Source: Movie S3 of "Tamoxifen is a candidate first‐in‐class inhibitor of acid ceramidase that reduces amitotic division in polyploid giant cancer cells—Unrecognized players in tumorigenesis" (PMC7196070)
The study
The authors use radiation to produce polyploid giant cancer cells (PGCC) in cultured human prostate cancer, melanoma and glioblastoma lines, and test how drugs acting on the sphingolipid enzyme acid ceramidase (ASAH1) affect these cells during recovery from the stress.

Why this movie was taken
It shows PGCC treated with LCL521, an ASAH1 inhibitor; other movies in the set follow PPC1 prostate cancer cells without mention of the inhibitor. The line is not named for this movie, but is probably PPC1 (8 Gy dose in the methods). The related still-image assay used 5 µM LCL521; the dose here is not stated. Single field, phase contrast, 20×, no fluorescent marker, so grey levels show cell outlines and texture only. The methods give one image every 15 min for 72 h; this file has 77 frames and no printed clock, so the exact span is unsure. Scale bar 50 µm.

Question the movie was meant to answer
How do giant cells behave over time in the inhibitor, in shape and in any production of new cells?

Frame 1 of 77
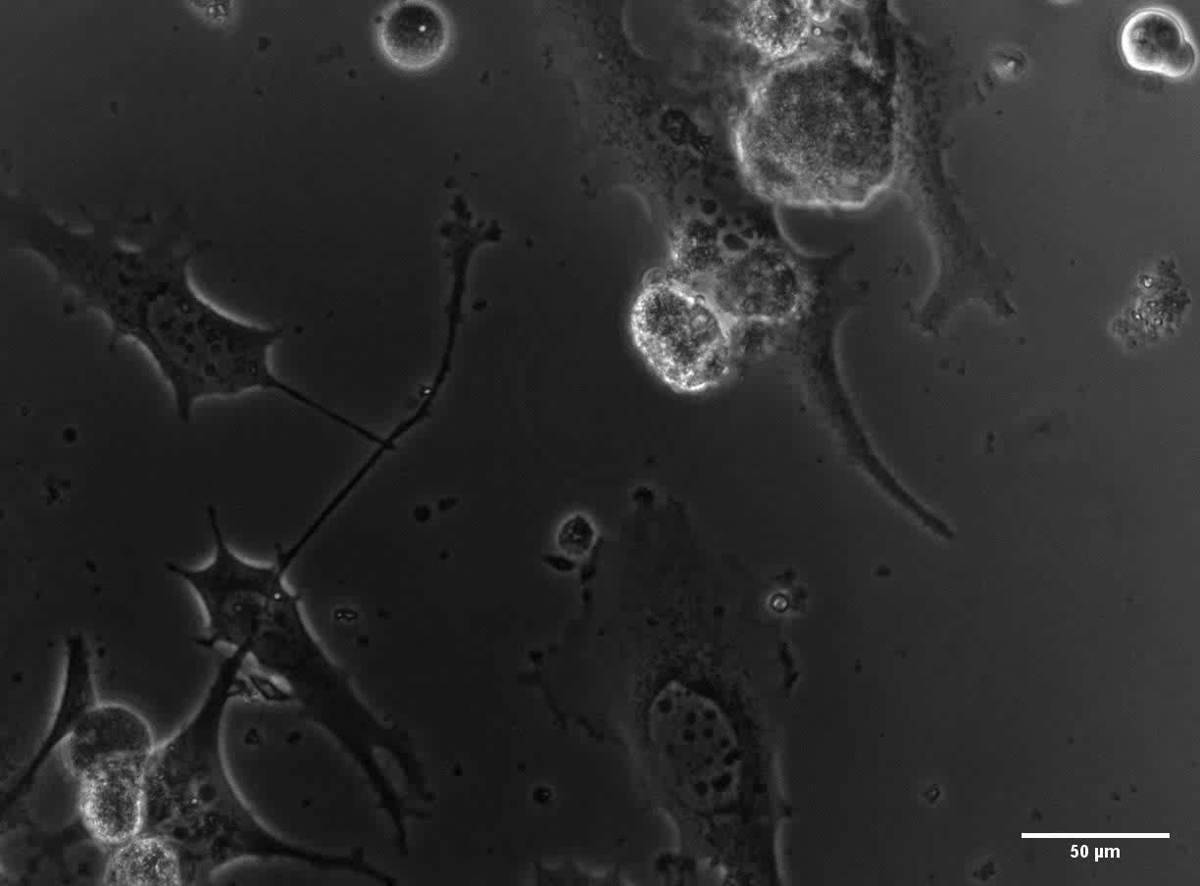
These are cancer cells that survived radiation by becoming polyploid giants. Damaged cells typically copy their DNA without completing division, so nucleus and cytoplasm enlarge together; in other work, some giants later release small, proliferating progeny. ASAH1 normally works in lysosomes, splitting ceramide into sphingosine and a fatty acid; sphingosine can then become the pro-survival lipid sphingosine-1-phosphate. LCL521 should therefore let ceramide build up, which tends to favour arrest or death, though no lipid is visible here. The movie tests whether giants under the inhibitor keep their shape, die or yield new cells.

At the start, the population is sparse and mixed. The flattest giant, low in the field, is firmly spread and has a nucleus roughly 30 by 45 µm containing many dense bodies, probably nucleoli, consistent with polyploidy. Its neighbours remain anchored by spiky edges and long, thin processes, one well over 100 µm, perhaps retraction tails or exploratory extensions. In the upper cluster, a giant carries vacuole-like inclusions beside rounded, granular bodies about 30 to 50 µm across. These could be dying cells, loosely attached cells or emerging progeny; one frame cannot decide. Scattered fragments suggest some cells have already died.

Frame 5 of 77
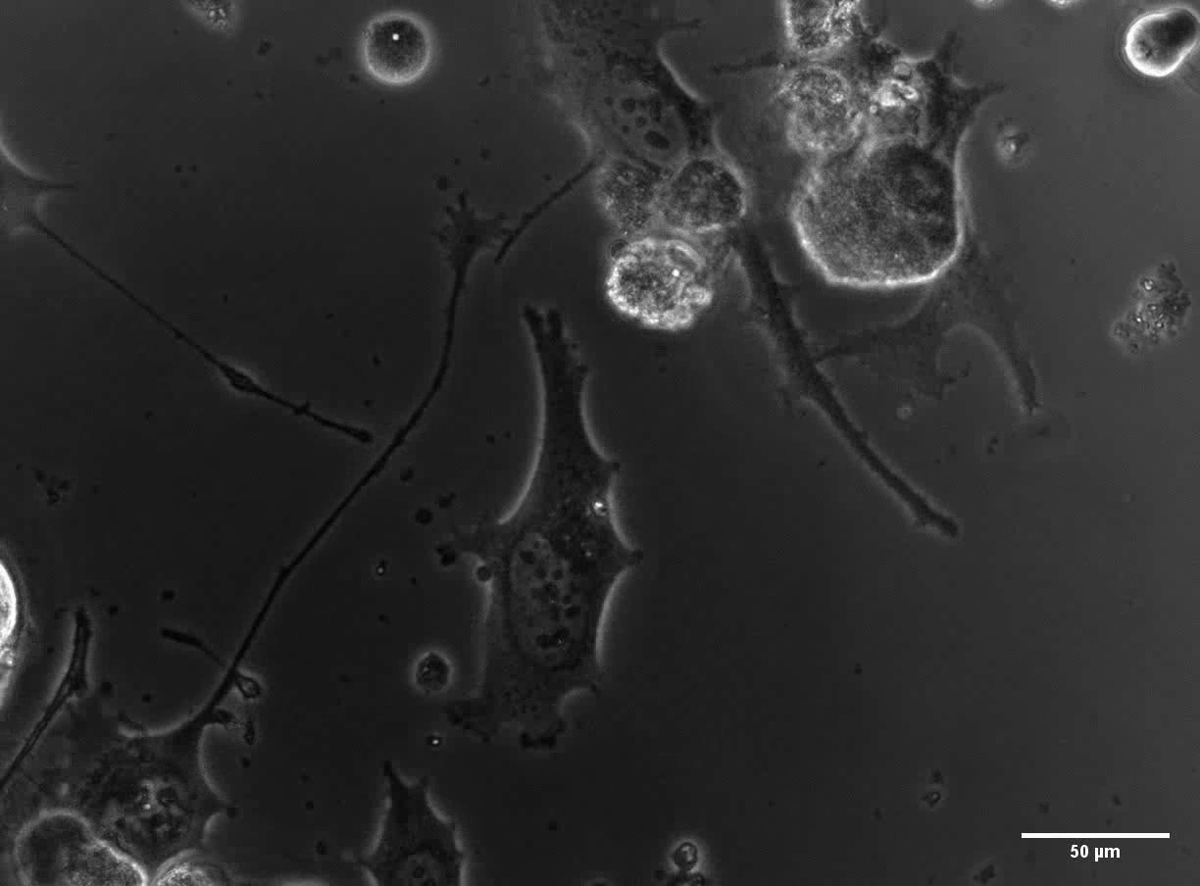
The giants are actively motile, so the inhibitor has not stopped their actin-driven crawling over this interval. The flattest giant spreads a broad front, then narrows into a spindle and extends toward the upper cluster. Its nucleus is carried about 70 µm and stays whole, with its dense bodies still visible. The cell at the upper left crawls away while the tip of its process stays almost fixed, drawing it from roughly 45 to over 130 µm. That identifies this process as a retraction tail: the body advances faster than the rear adhesions release, perhaps because adhesion turnover or rear contractility is slow.

In the upper cluster, the inclusions I called vacuole-like now appear within a clear nuclear outline, so they are probably nucleoli. The granular spheres stay attached and shift with the cells beneath. The brightest has an irregular, blebbed surface, which favours a dying cell over emerging progeny but does not prove it. No division or release of a new cell is visible.

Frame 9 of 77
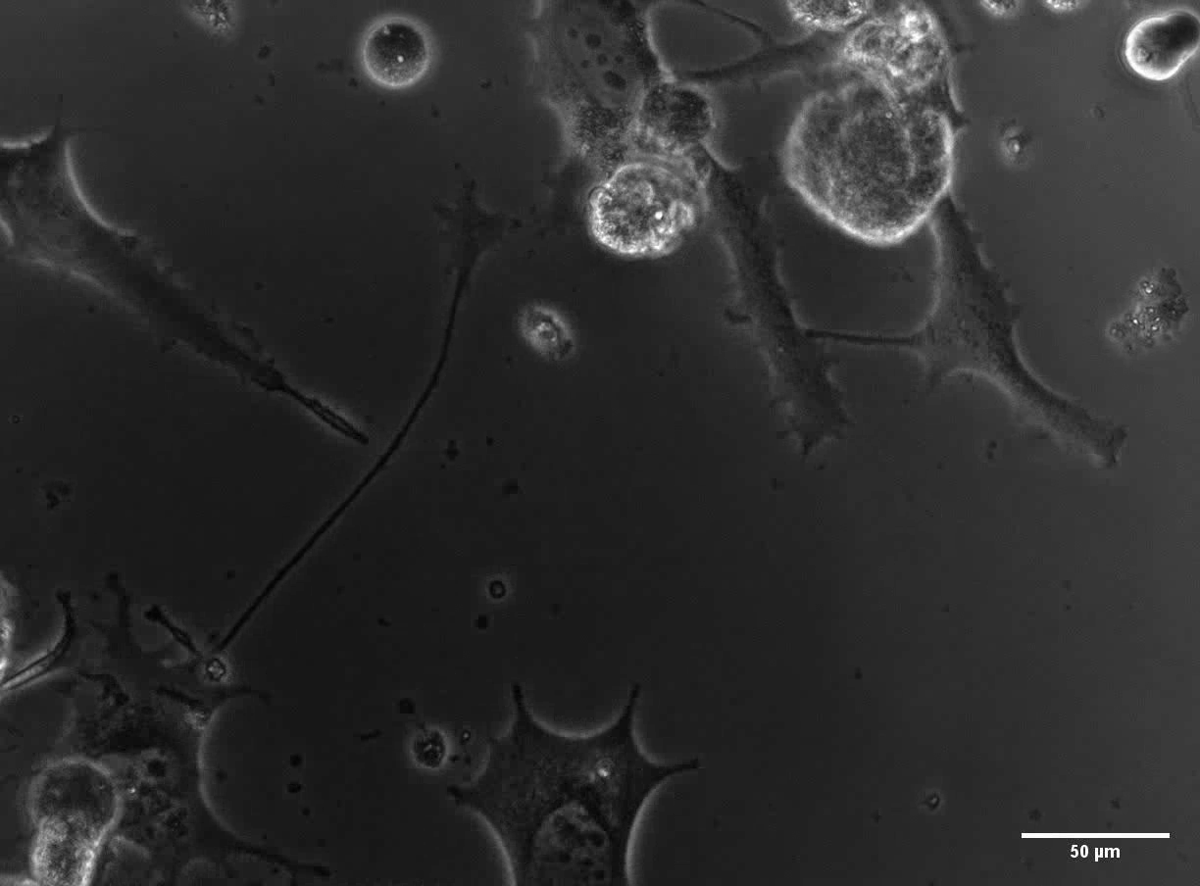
The giants keep reversing direction, and one leaves part of itself behind. The flattest giant pulls back from the upper cluster, its nucleus travelling about 80 µm the other way. Its former leading extension stays anchored and is drawn into a thread roughly 90 µm long. By frame 8 the thread is gone and a small granular body sits where its tip adhered. The cell probably snapped its tail, and the stranded tip rounded up. That remnant is probably cytoplasm without a nucleus, so it should not be counted as progeny.

The upper-left cell moves back along its still-attached process, which refills and thickens. My "retraction tail" label was therefore too one-way: the anchored process can also guide the cell's return.

Near the cluster, a dark process shortens and broadens while its neighbour elongates, keeping a thin link to it. The largest rounded body develops internal clefts, perhaps membrane folds or overlapping cells; it does not separate. The blebbed sphere stays attached, and no division is visible.

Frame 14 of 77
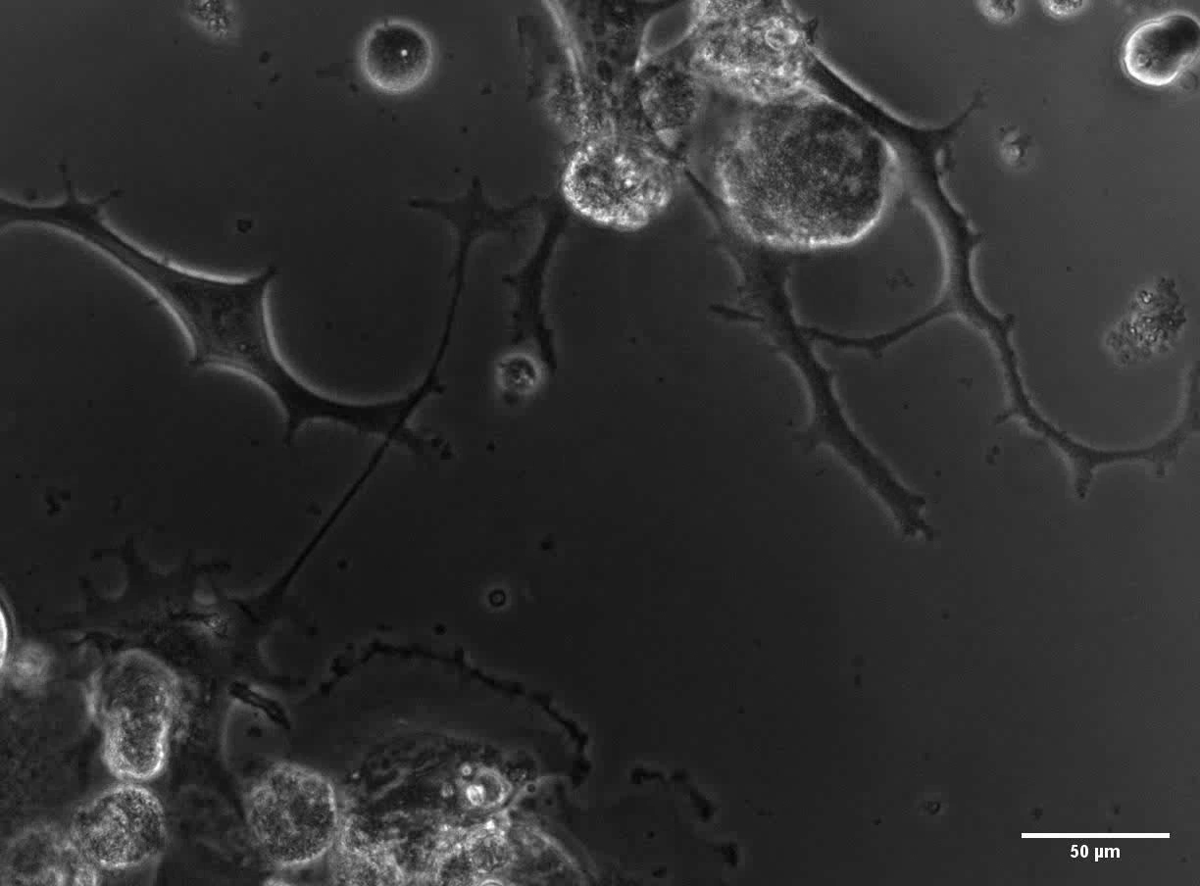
The giants are narrowing into long, branched arms while continuing to crawl. The cell right of the cluster loses its broad body to thin, spiky branches with concave edges, as expected when contractile tension pulls between a few adhesion points. Its link to the neighbouring elongated cell persists. The upper-left giant brings its nucleus into view, then throws an arm across the long thread from the lower-left cell. A new process, first clear at frame 11, grows about 55 µm from beneath the blebbed sphere.

The large rounded body loses its clefts and remains one granular mass, which argues against partition into daughters. The small remnant rounds up, shifts, then meets the new process, so it is loosely attached or weakly motile; its origin as a snapped tip remains a guess.

The flattest giant leaves the field, and a broad, ruffled lamella enters there by frame 14; I cannot confirm it is the same cell. Extra granular spheres also come in from outside, so they are not evidence of progeny. No division is visible.

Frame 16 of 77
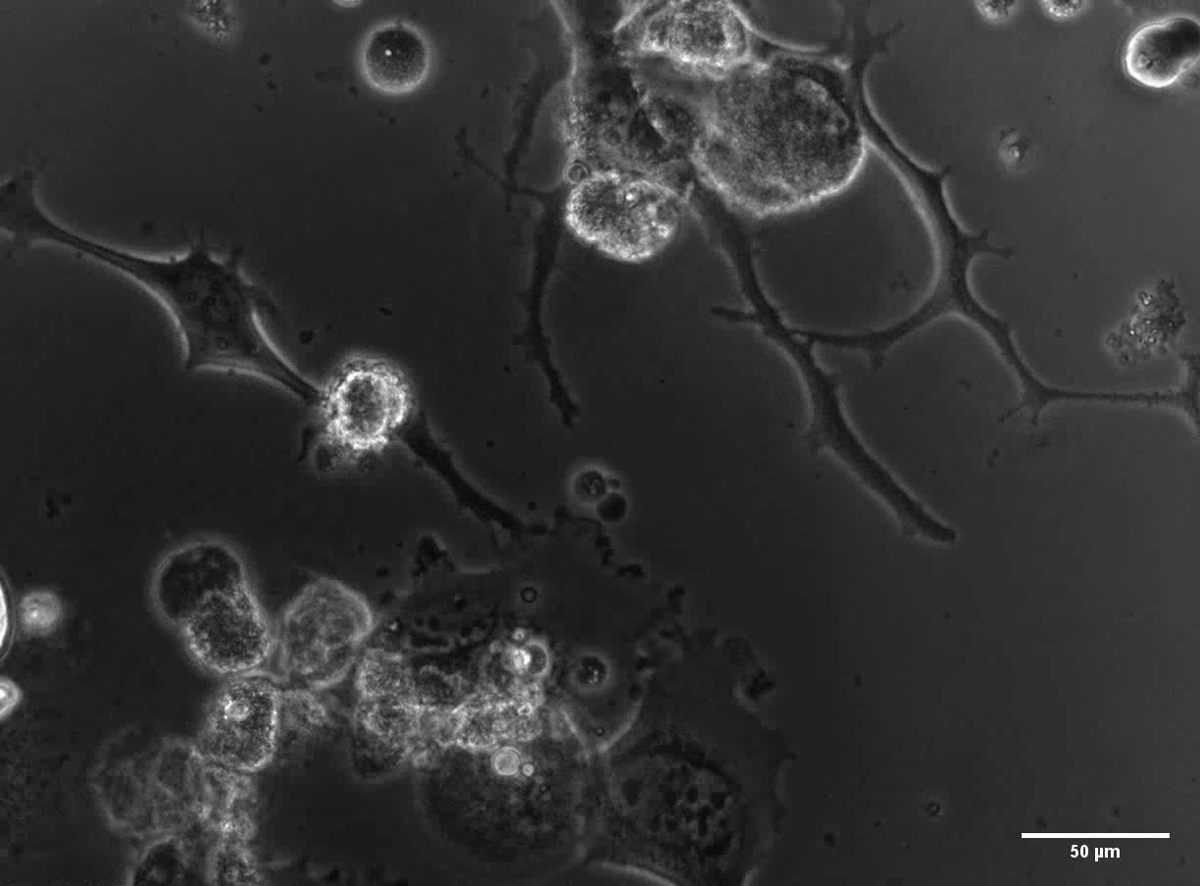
The cell at the lower end of the long thread abruptly lets go of the substrate. Its flat, spiky body rounds into a bright pear still tethered by the thread, then travels about 70 µm up it by frame 16 and stops on the upper-left giant's arm. Stored tension in the thread, or its active contraction, probably hauled the body once its adhesions failed. Its surface is now heavily blebbed, consistent with strong actomyosin contraction and possibly early apoptosis. Mitotic rounding remains possible, but no daughters appear.

The arm beneath it lengthens by about 40 µm and reaches the advancing lamella. A large nucleus with many dense bodies follows that front, supporting but not proving that the flattest giant has returned.

Nearby, a two-lobed body resolves into one clear and one granular lobe. That asymmetry suits a fluid-filled bleb or overlapping bodies better than equal division. The presumed tail remnant now has a small companion, either a split piece or a captured fragment.

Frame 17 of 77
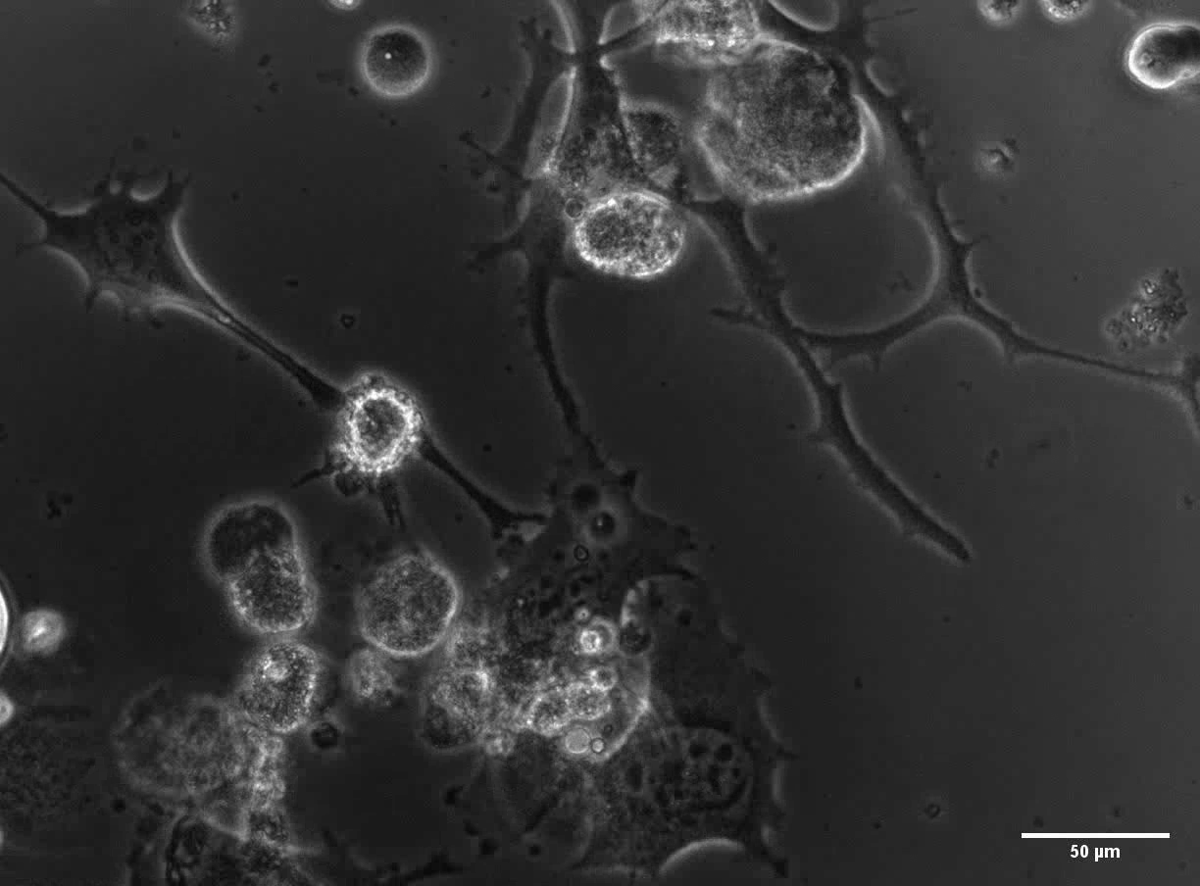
The giants are pulling on one another and regaining contacts, while the detached cell neither divides nor breaks up. The upper-left giant draws its body back about 40 µm, stretching its arm into a taut cable that still ends at the blebbed cell. That cell moves only about 10 µm and stays rounded, but short dark spikes now fan out beneath it. They could be its own attempt to re-adhere or branches of the arm below. If they are its own, they favour a contracted but living cell over one committed to apoptosis.

The broad lamella gathers into points with concave edges, as tension rises between its adhesions, and meets a lengthening process from the upper cluster. A second patch of dense bodies and an internal border suggest two overlapping giants, so my single-cell reading was probably too simple. The lamella now lies beneath or around the presumed tail fragments; engulfment is unproven.

Nearby granular spheres shift up to 30 µm, probably carried by cells they touch. The two-lobed body keeps its unequal lobes, with no separation.

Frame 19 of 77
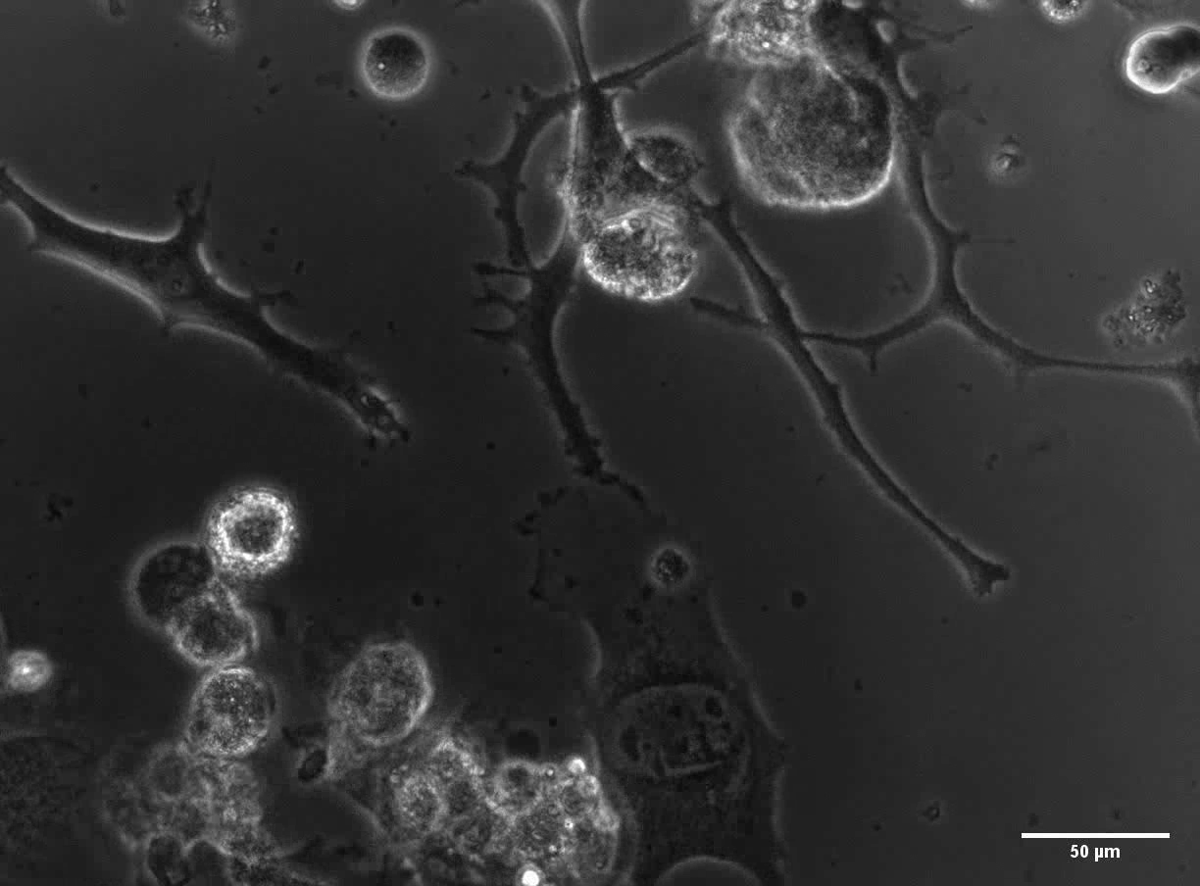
The contacts formed by frame 17 give way, and two overlapping giants separate. The broad lamella first gathers into a concave edge. One giant then carries or pulls the granular, vesicle-rich mass down out of the contact zone, while the other keeps an intact nucleus about 40 µm wide, with dense bodies. This supports the two-cell reading. The presumed tail fragments also appear to part, one staying over the remaining giant, which suggests they were carried passively.

The upper-left giant's arm stays extended after losing its contact with the lamella, then its tip recoils about 65 µm by frame 19 while the cell body slides forward. The arm therefore shortens from both ends, probably under its own contractile tension. The blebbed cell leaves it in the same step and comes to rest against the two-lobed body, which one dark spike had reached at frame 18. It is now compact, without visible spikes, so the case for re-adhesion weakens; death remains unproven.

The remaining giant then spreads a thin, ragged margin toward the upper cluster's process. No division is visible.

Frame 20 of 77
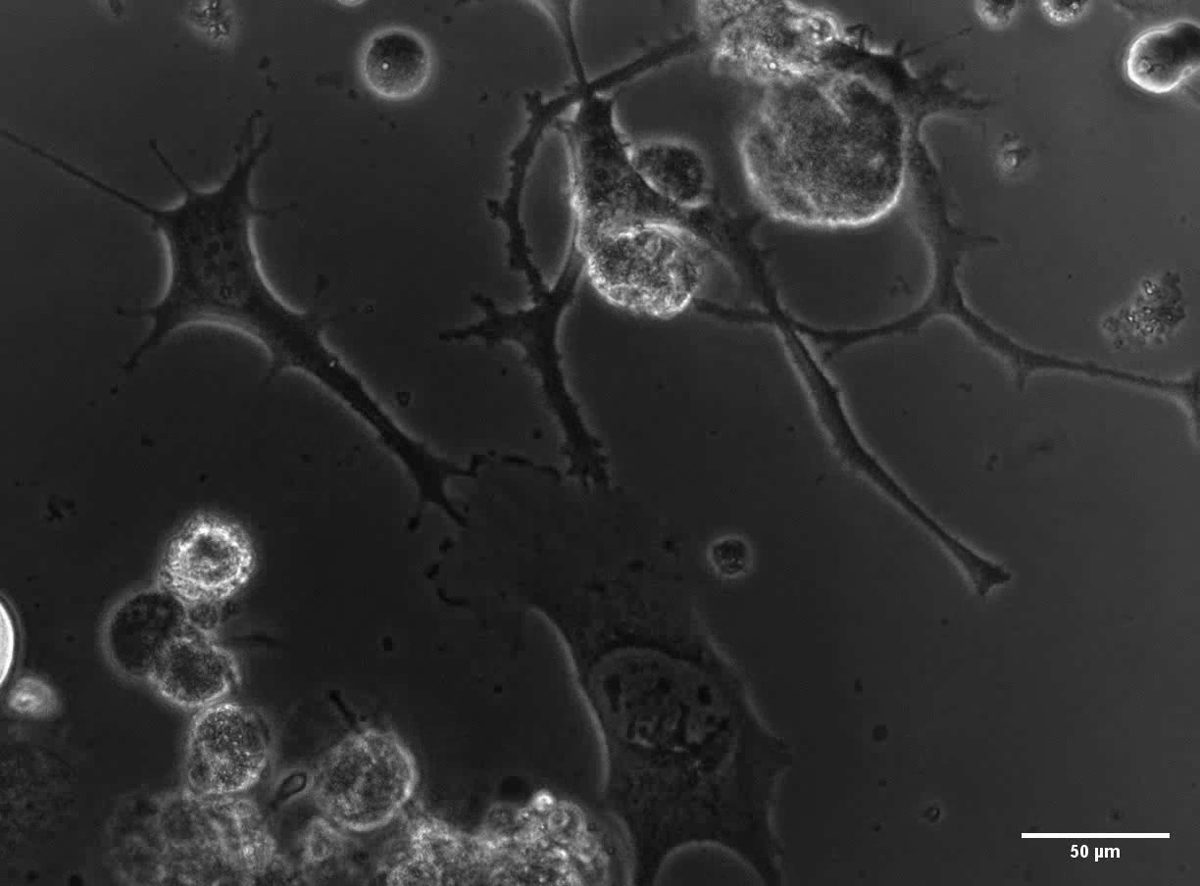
The upper-left giant reverses its recoil and rebuilds contact with the flat giant, so the collapse of its arm was a reversible retraction, not failure. Its arm advances about 35 µm and splits into several pointed tips, probably by renewed actin protrusion and adhesion. Behind it, the thick rear process is drawn into a thin thread, as the body shifts forward and gathers between its adhesions, bringing the nucleus with its dense bodies back into view.

The flat giant contributes too: its thin, ragged margin spreads about 30 µm to meet those tips, while its nucleus shifts only slightly and stays whole. The presumed tail fragment moves about 20 µm to that giant's edge or just beyond it, which argues against engulfment.

The blebbed cell stays rounded and rough-surfaced against the two-lobed body, with small bodies now visible between them. These could be blebs, debris or newly exposed neighbours; no division producing them is visible. The vesicle-rich mass keeps receding with its attached sphere.

